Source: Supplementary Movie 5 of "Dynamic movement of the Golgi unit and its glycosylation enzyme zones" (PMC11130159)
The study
The authors use tagged proteins and super-resolution microscopy to study how the Golgi complex of cultured cells is built, where glycosylation enzymes sit in it, and how both behave in living cells. They call small Golgi discs, 1-3 µm across, 'Golgi units'.

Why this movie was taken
It follows Golgi units at higher time resolution and in 3D, after slower 2D filming. Living human Caco2 cells express mNeonGreen-golgin-84 (green) from a transfected plasmid; the authors use it to mark the rim of each unit. The title in the frames instead says 'giantin-positive membranes', so the exact marker is unsure; both proteins are used as rim markers. No drug treatment is mentioned. There is one panel, a 3D reconstruction from SCLIM (fast spinning-disk confocal), one volume every 3 s; the printed clock runs from 0 to 2 min 45 s. Playback is 15x real time. One grid square is 2.98 µm; the view differs in zoom and angle between the first and last frames. Arrows were added by the authors.

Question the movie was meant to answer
Do the shape of Golgi units and their relation to neighbouring units change over seconds to minutes, and if so, how?

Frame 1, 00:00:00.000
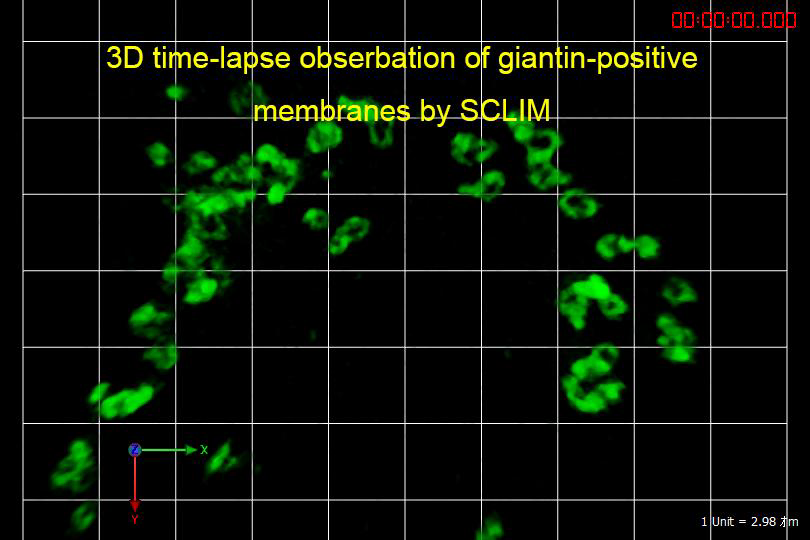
The Golgi complex of this living Caco2 cell is divided into many small discs, the Golgi units, where cargo from the ER is glycosylated and sorted. In mammalian cells generally, stacked cisternae are linked side by side into a ribbon, held near the centrosome by microtubules and dynein. Golgin-84 and giantin are membrane-anchored coiled-coil proteins concentrated at cisternal rims, where golgins help capture transport vesicles. Whichever of the two is tagged here, the signal should outline each unit and leave its enzyme-rich centre dark.

That is what the frame shows: many units appear as hollow rings roughly 1-1.5 µm across, while others look like solid bars or patches, probably discs seen edge-on or overlapping. The units form a broken arc around an unlabelled region, plausibly the nucleus, although nothing marks it. Some stand alone, while others crowd into clusters along one flank of the arc. Two units on the opposite flank are joined by a thin bridge, and a large and a small ring inside the arc touch in a figure of eight.

One volume cannot say whether such pairs are fusing, separating or merely adjacent, nor whether their membranes are continuous. Volumes every 3 s will test whether these shapes and contacts are stable or constantly remodelled.

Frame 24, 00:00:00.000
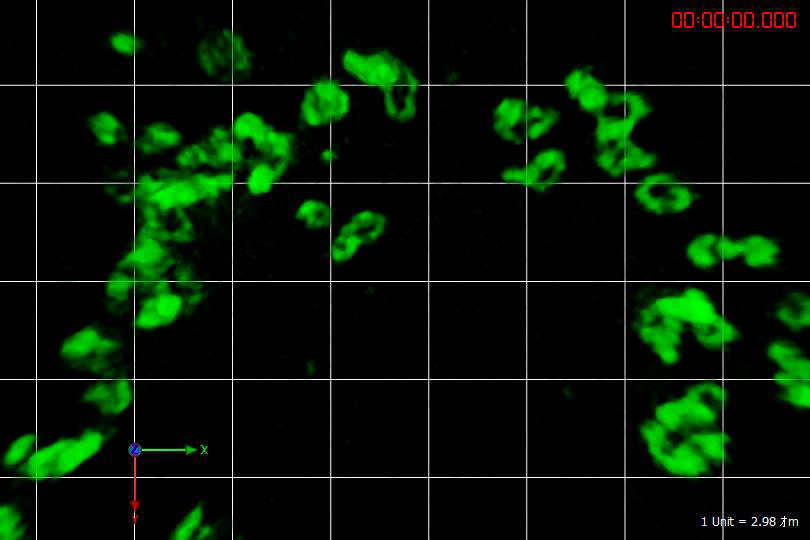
No time has passed for the Golgi: the clock still reads zero and the same volume is simply shown enlarged, so nothing here is remodelling. The lower cluster on the bridged pair's flank looks more filled in than before, but with time stopped this must come from the changed rendering or viewpoint. Similar small changes in apparent shape later will need the same caution.

The closer view does clarify the starting arrangement. An isolated unit just above the bridged pair is an oval ring about 1.7 by 1.2 µm with a dark centre, as expected for a rim golgin around a disc. At the top of the arc, now clear of the title, a solid bar adjoins a hollow loop, probably two units seen at different tilts. The bridged pair spans nearly 3 µm, with marker-positive material between its two ends. That link could be a rim-derived tubule or a small unit wedged between them; only its behaviour over time can help tell.

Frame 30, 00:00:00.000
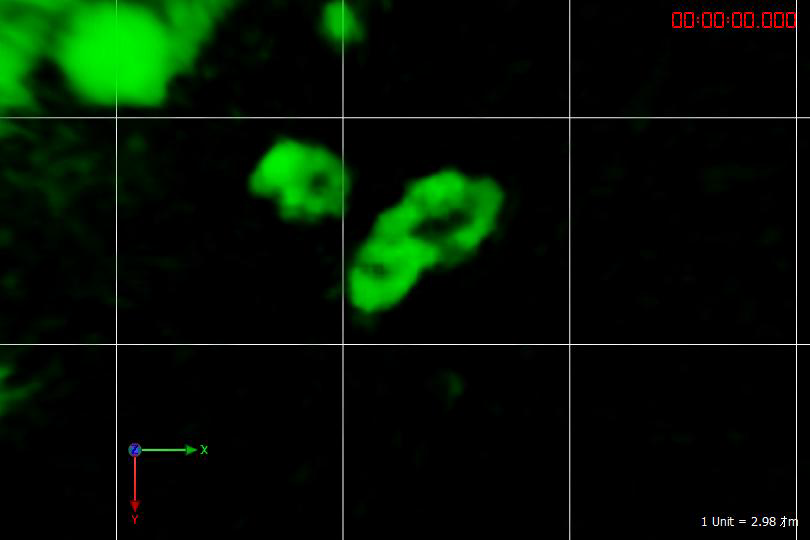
The Golgi is still at its starting moment, since the clock has not advanced. The view has closed in on three units inside the arc: the figure-of-eight pair and a smaller neighbour, set apart from the crowded flank. Their apparent enlargement is perspective, not growth, so the grid gives only approximate sizes.

The pair, roughly 2-2.7 µm long, has a large and a small marker-poor centre separated by a continuous band of rim marker. That fits two discs with their rims pressed together, or one unit being pinched or partly joined. Marker running between them does not prove that their cisternal membranes are continuous. The neighbour is about 1 µm across, with a small off-centre hole and a thick, bright side; it may be tilted, or its rim membrane may be unevenly distributed. A narrow dark gap separates it from the pair, so any link there must be unlabelled or too faint to see. This gap and the pair's internal band are the features to follow once time runs.

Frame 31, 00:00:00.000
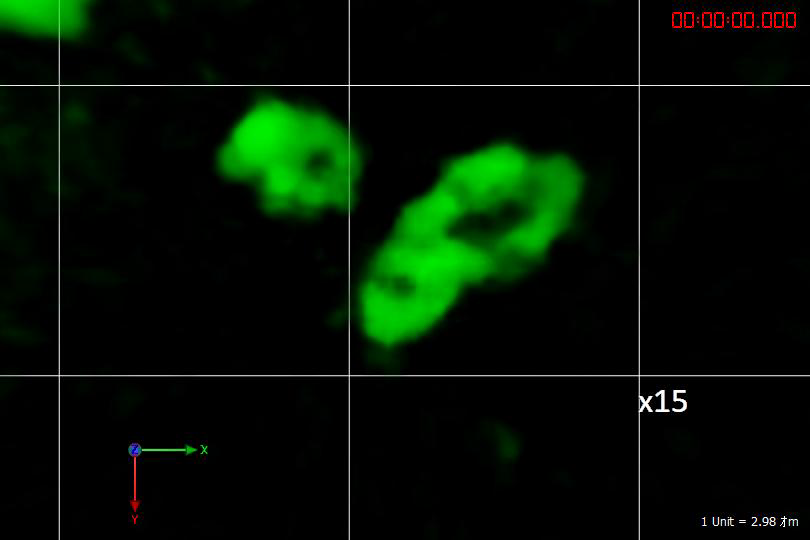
No Golgi time has passed, because the clock still reads zero, so these three units are in the same state seen from closer up. The pair now measures nearly 3 µm against the grid, and its neighbour about 1.5 µm. Since nothing can have grown, this confirms that the grid cannot give exact sizes here.

The rim marker is clearly uneven around each unit. The larger ring has thick, bright stretches, but its rim is faint on one side close to the junction with the smaller ring. That could reflect golgin-rich and golgin-poor stretches of rim, or a tilted disc whose rim lies partly at another depth. Faint signal also sits just off the smaller ring's free end and beside it. It might be small carriers or thin tubules, but it is too weak to separate from blur. The neighbour remains separated from the pair, which sets the baseline for any later contact.

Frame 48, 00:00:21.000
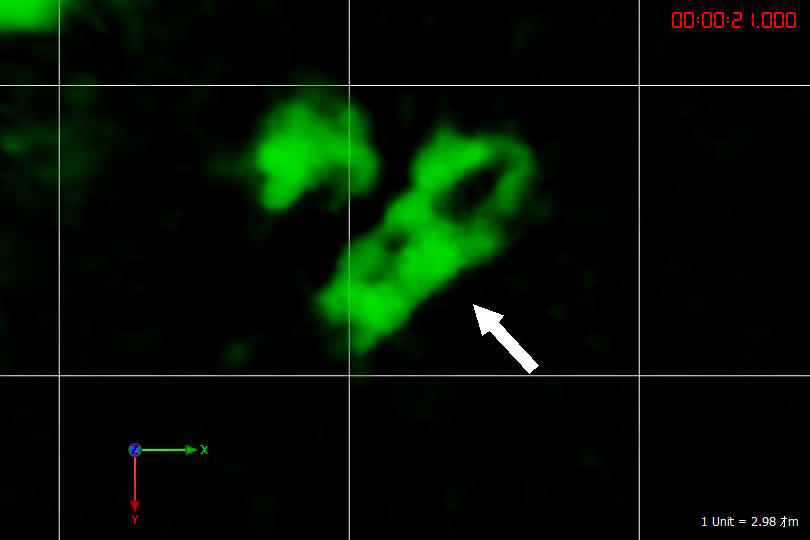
The Golgi units are now deforming and shifting within seconds, while the figure-of-eight pair stays joined. The viewpoint is fixed, and by 21 s the neighbour has moved about 0.2 µm and the pair about 0.4 µm toward each other, roughly halving their gap, so drift of the whole cell cannot explain it. Jostling by microtubule motors is a likely cause, though neither motors nor tracks are labelled.

By 3 s the smaller unit's dark centre has filled in and a notch marks the arrowed junction. At 12 s the larger ring's outer side is faint and looks open, then closes again. The pair meanwhile stretches, and at 18 s its waist thins to about 0.6 µm, as if the two units might part. By 21 s the waist is nearly 1 µm broad with a straight flank, and a small dark hole has reappeared in the smaller unit near the junction. Tilting discs or redistributing rim membrane could do this, so the broader contact is not proof of fusion. The neighbour's small hole has become a notch open on one side, making it horseshoe-shaped. Very dim marker spans the gap to the pair at 18 s and is gone at 21 s, too faint to call a contact.

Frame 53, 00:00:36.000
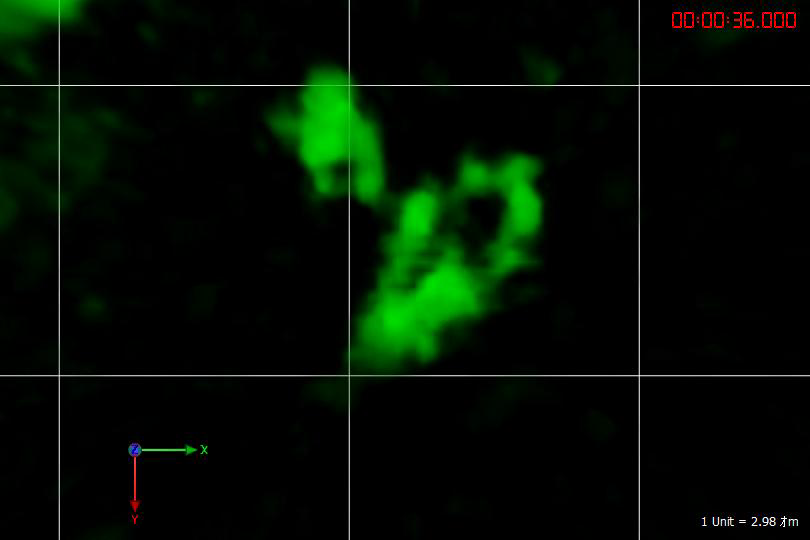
The neighbouring unit now makes what looks like a brief contact with the joined pair, so relations between Golgi units can change within seconds. Its nearer arm reaches toward the pair from 27 s, and by 30 s dim marker spans the gap close to the pair's junction. At 33 s the gap is dark again and the neighbour is a compact ring, but at 36 s its arm has extended back to almost touch the larger unit. This reversal argues against stable fusion. Golgin tethering, a short-lived tubule or simple jostling could each explain it, and exchange of membrane or enzymes is untested.

The pair stays connected but keeps reshaping. The arrowed notch returned at 24 s, so the broad flank at 21 s was only transient. The smaller unit goes from a clear ring at 24 s to a solid wedge. The larger one's rim opens at its outer end by 33 s and is beaded at 36 s, with a gap toward the neighbour, perhaps through tilting or uneven golgin distribution rather than breakage.

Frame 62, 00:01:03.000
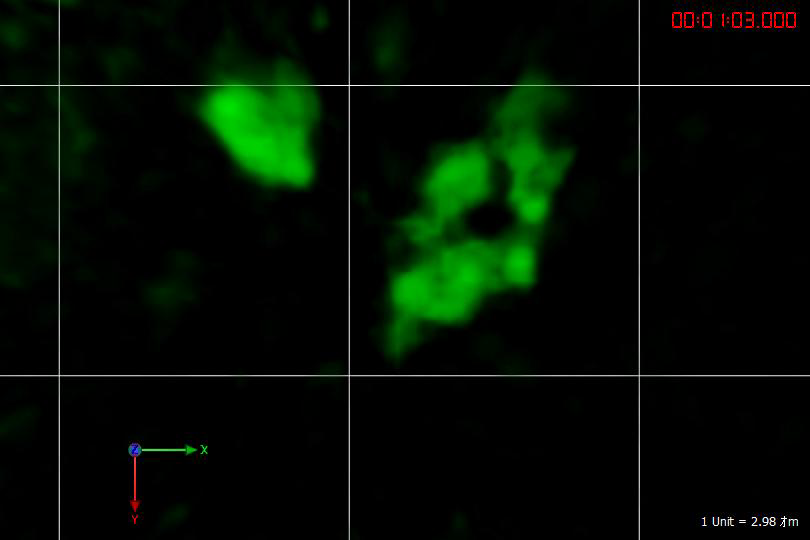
The neighbouring unit makes one more clear contact with the joined pair and then separates, so a Golgi unit can touch another repeatedly without staying attached. At 39 s its arm bridges the gap as plainly as at 30 s. By 42 s the gap is dark again, and by 63 s the neighbour has moved about 0.5 µm away and the pair about 0.4 µm, mostly in the opposite direction, leaving roughly 1 µm between them. Opposing pulls by microtubule motors are a plausible cause.

The pair instead becomes harder to divide into two. The waist and its band are distinct at 42-45 s, but by 48 s the notch is gone, and at 54 s beaded rim marker surrounds a shared elongated outline with only dim signal across its middle. From 57 to 63 s the smaller unit is again a solid bar against one narrowed hole. Partial merging would fit, but so would tilting and overlap.

The larger unit's outer end has a thin protrusion at 42 s, a separate spot beyond it at 45-48 s, a continuous extension at 51-54 s, a separate spot again at 57 s, and a joined extension at 60-63 s. This could be a tubule whose neck repeatedly dims, or small carriers leaving and arriving.

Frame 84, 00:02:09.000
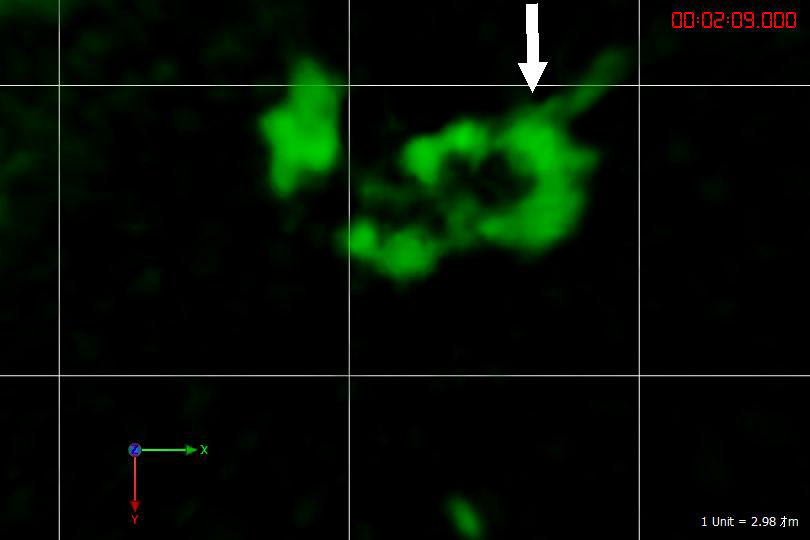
The joined pair now behaves for a time like one unit, strengthening the case for merging without proving it. By 69-75 s a continuous rim surrounds one elongated dark centre. The outline distorts, but at 117 s it is again a broad ring with only faint marker across its middle. At 126 s a solid wedge adjoins a round ring, and by 129 s the larger end encloses its own hole behind a dim, patchy partition, while the smaller end is an open arc of separate rim patches. This could be partial re-division, but tilting or uneven golgin would look similar.

The outer end also sends out membrane repeatedly. A bright blob on a short stalk at 66-69 s lies beyond a dark gap at 72 s and has largely vanished by 75 s, so a small piece may have left. A long faint process follows at 78-93 s, then a bulb beyond a narrow neck at 96 s and a separate spot at 99 s. After fading, a thin process about 1 µm long stands at the arrow at 129 s. Motor-pulled tubules are a likely explanation, some perhaps shedding small carriers, but dim necks could also give these gaps.

The neighbour makes another short-lived contact, with a dim loop bridging the gap at 84 s but gone by 87 s. Separation at 63 s was therefore not final.

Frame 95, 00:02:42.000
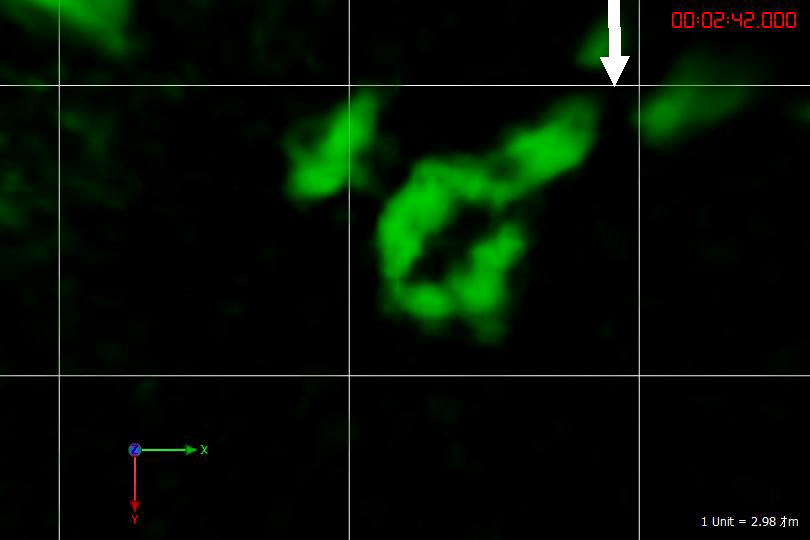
The joined Golgi unit now appears to give up part of its membrane: its outer process thickens, is drawn out and separates. The process strengthens at 135 s, ends in a bright bulb at 141 s and bends into a hook at 144-147 s, while the larger end of the unit tapers, so rim membrane is probably flowing into it. By 156 s a narrow neck links a bulb over 1 µm long to the main ring. At 159 s a dark gap of about 0.3 µm opens at the arrow between a tapered stub and a compact piece. At 162 s the gap is about 0.4 µm, the stub is thicker and shorter, and the outer piece is blurred and over 1 µm long.

Motor pulling followed by scission would explain this order, but an unlabelled tubule could persist. The piece is larger than a typical transport vesicle. A separate spot that has lain farther out since about 144 s was never joined to the process, so it is not the released piece.

The remaining ring again surrounds one main dark centre, so the partition at 129 s was not a lasting re-division. The neighbour makes another brief contact through a dim loop at 135 s, backs off by 141 s, sends a thin strand across at 147 s, and lies close at 162 s with only dim signal between.

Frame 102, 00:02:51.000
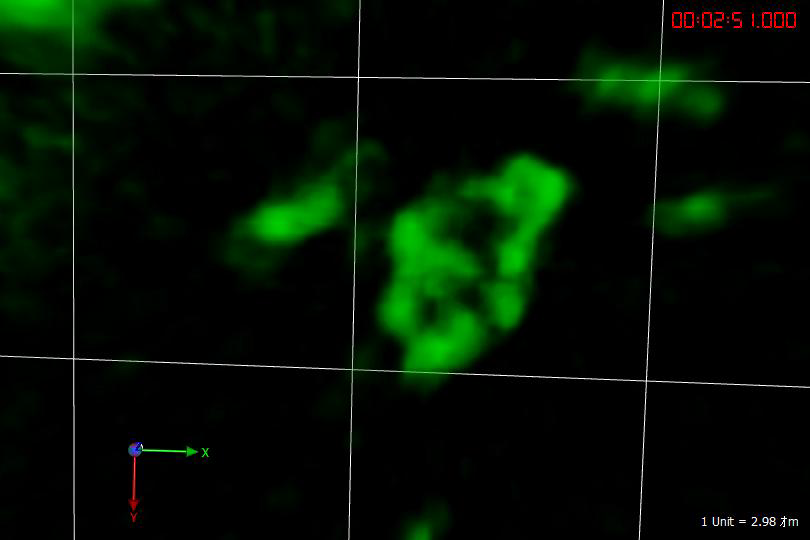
The joined Golgi unit stays separated from the outer piece and takes its stub back into its rim, which supports scission near 159 s over a merely dim neck. By 165 s the outer piece lies about 1.3 µm away while the stub shortens to a knob, and by 168 s the unit is a broad ring again. Such recoil would fit release from a pulling force. The outer piece then shrinks and dims, perhaps by leaving the bright depth, and lies somewhat nearer at 171 s, but no visible link re-forms. An unlabelled tether remains possible. The spot seen farther out since before the split brightens at 165 s into a second piece roughly 0.6 µm from the knob, then elongates nearby. It is probably another Golgi element arriving, although it could have met part of the released membrane.

At 171 s marker crosses the ring's interior, leaving a larger and a smaller dark centre. This resembles the original figure of eight, but the partition at 129 s vanished, so one volume cannot show re-division.

The neighbour probably makes another brief contact: at 168 s a bright spot and faint strand reach the ring, then by 171 s it has drawn back to a bar with a dim loop. The clock then stops while the view tilts, so later shape differences are not remodelling.

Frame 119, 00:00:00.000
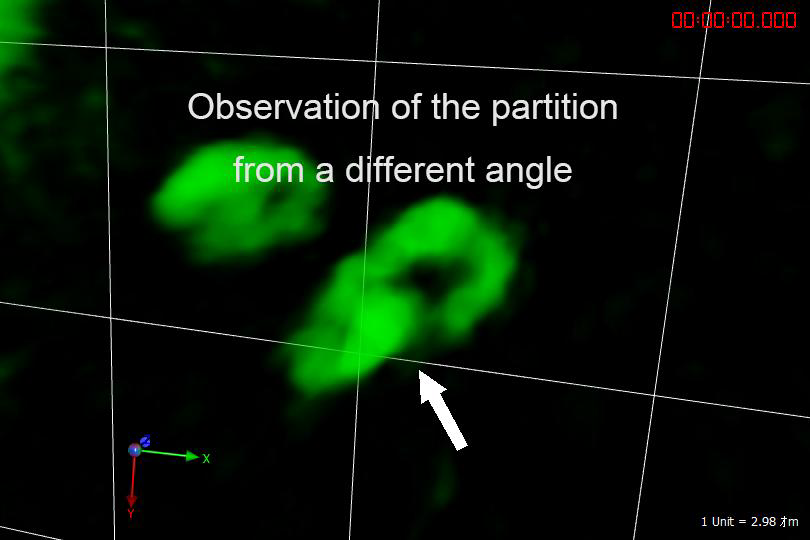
The Golgi has not returned to its earlier state: the recording restarts at zero, so the joined pair is seen again before remodelling, now from an oblique angle. First, with the clock held at 171 s, the later ring keeps its larger and smaller dark centres as the view tilts. The marker crossing it is therefore less likely to be an accident of one viewpoint, although its persistence in time remains untested.

At zero, the pair is still joined from this second angle, with a bright band at the arrowed junction. The authors call this band a "partition": the double rim still dividing two units that they regard as fusing. Seeing it from here too makes a simple overlap less likely. The smaller unit's hole is nearly hidden, so viewing angle alone can make a ring look solid, which may also explain its filled look at 3 s. The larger unit's rim remains faint near the junction, favouring a genuinely golgin-poor stretch there. A dark gap still separates the neighbour, supporting real initial separation. The replay can show whether the partition persists as the units reshape.

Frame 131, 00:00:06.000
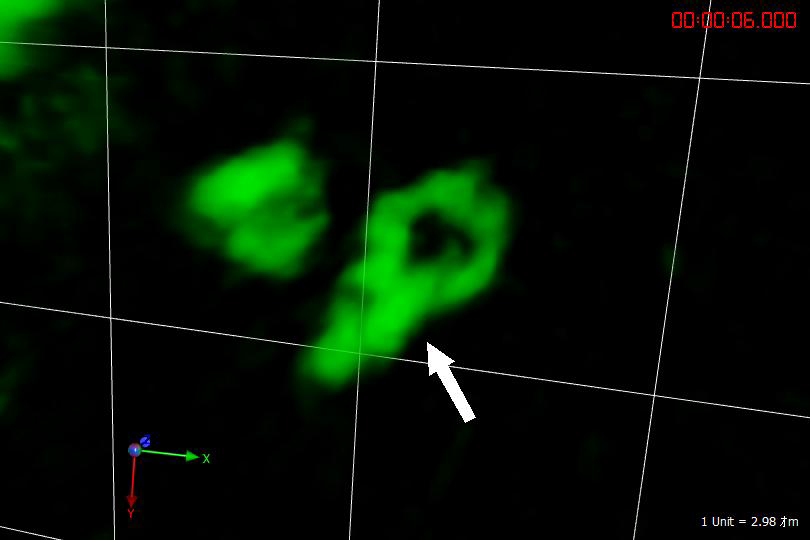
The larger Golgi unit closes the weak part of its rim within 6 s while staying joined to the smaller one. The stretch beside the arrowed junction, faint from both angles at zero, now carries a continuous band of marker around a rounder, well-defined dark centre. My golgin-poor stretch was therefore temporary, not a fixed feature of that rim. Lateral flow of golgin-bearing membrane could fill it this quickly, though a change in the disc's tilt could contribute.

The smaller unit now shows two bright sides flanking a dim cleft, with a bright junction still linking it to the larger ring. Its filled centre at 3 s from the first angle may thus have been partly overlap, rather than loss of its marker-poor interior. The neighbour has become two thick sides with a cleft facing the pair, matching the horseshoe seen later from the first angle. It has shifted slightly, but a dark gap remains, so there is no contact yet.

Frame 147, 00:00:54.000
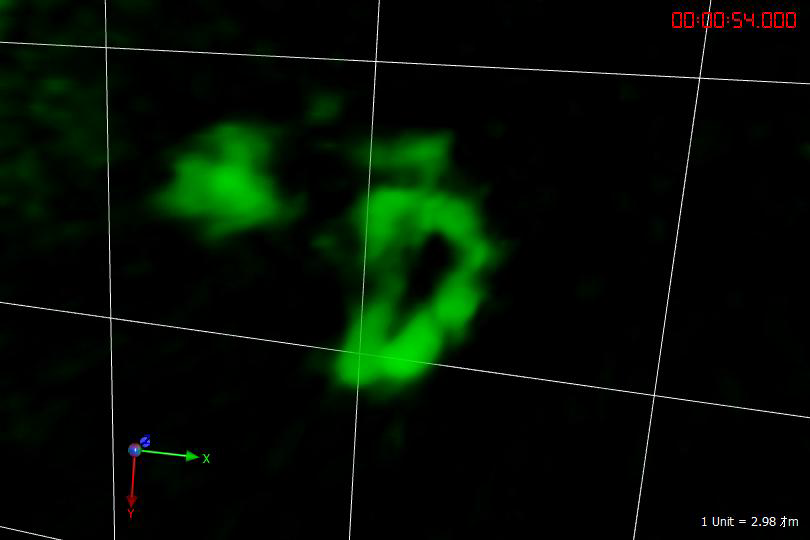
The joined Golgi units open into one shared outline again in this replay, so overlap from a single viewpoint is a less likely explanation for the apparent merging. The pair first stretches and its waist narrows at 15-18 s from this angle too, so that near-parting was real, but it broadens again by 21 s. At 45 s a waist and a band of marker still divide the units, but by 54 s a beaded rim encloses one long dark centre reaching into the former smaller unit. The partition has thus lasted about 45 s before opening. Fusion of their rims would fit, although membrane continuity remains untested.

The weak rim stretch beside the junction, closed at 6 s, gapes at 15 s, fills by 21 s and is open again at 30 s. Golgin-bearing membrane there is probably redistributing repeatedly, with tilt contributing.

The neighbour's arm bridges to the larger unit at 30 s and again at 39 s from this angle too, then draws back by 42 s, so two real but brief contacts are likely. At 54 s the outer extension appears as a bar beyond the rim with only faint signal between, so whether it is continuous with the rim then is uncertain.

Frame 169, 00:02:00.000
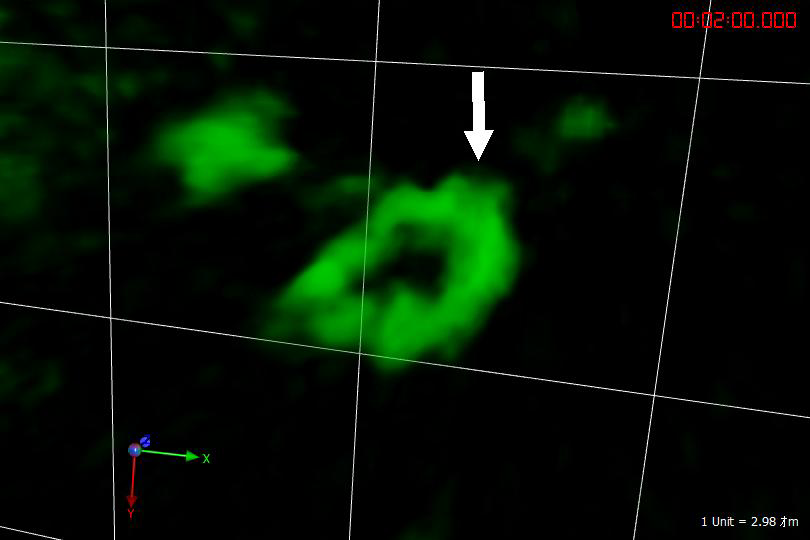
The joined Golgi unit keeps a largely shared outline from this angle too, while rim membrane gathers at its outer end and then spreads back. At 66 s a continuous rim surrounds one long dark centre, although dim marker lies across the former smaller unit. The ring then narrows and distorts. By 99-108 s its outer end is a bright, solid lobe, and the rim facing the neighbour is weak and patchy. By 120 s the lobe is gone and an evenly thick rim encloses one broad hole. Golgin-bearing membrane probably flowed back along the rim, though tilting could add to the effect.

The outer end bears a blob at 66-69 s that lies just beyond a dim gap at 72 s and is nearly gone at 75 s, as from the first angle, which supports a small carrier leaving. A faint process follows at 87 s, a small spot lies beyond a dark gap at 99 s, and at 120 s one lies roughly 0.8 µm away. A passing carrier or unlabelled tubule would also fit these. The arrowed end has no long process yet.

The neighbour is linked to the ring by dim marker at 84 s, confirming that brief contact, and reaches toward it again at 99 s with a spot in the gap, but forms no lasting link.

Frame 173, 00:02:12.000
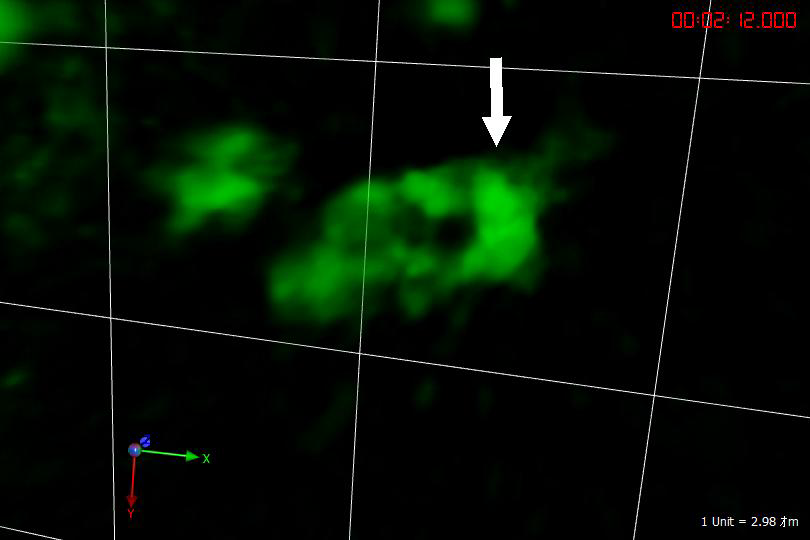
The joined Golgi unit now sends a thin membrane process from its outer end, an early step toward the later split, though its signal fades within seconds. A short spike rises at the arrow by 123 s. By 126 s a thin, bent process about 1.4 µm long reaches the place where the outer spot lay, then it is shorter at 129 s and only faint haze at 132 s, while the adjoining rim becomes bright and thick. Motor pulling followed by partial retraction would fit, though the tip may have left the bright depth or the tubule may only have dimmed. Because the process meets the spot's position, that spot may have been the tip of a dim tubule rather than a departing carrier.

The rim also breaks into patches. At 126 s a solid wedge adjoins a round ring, at 129 s the smaller end is an open arc, and by 132 s dim marker fills much of the middle. The same partition-like state thus appears from both angles, so tilt alone is less likely. The neighbour changes shape without visible contact.

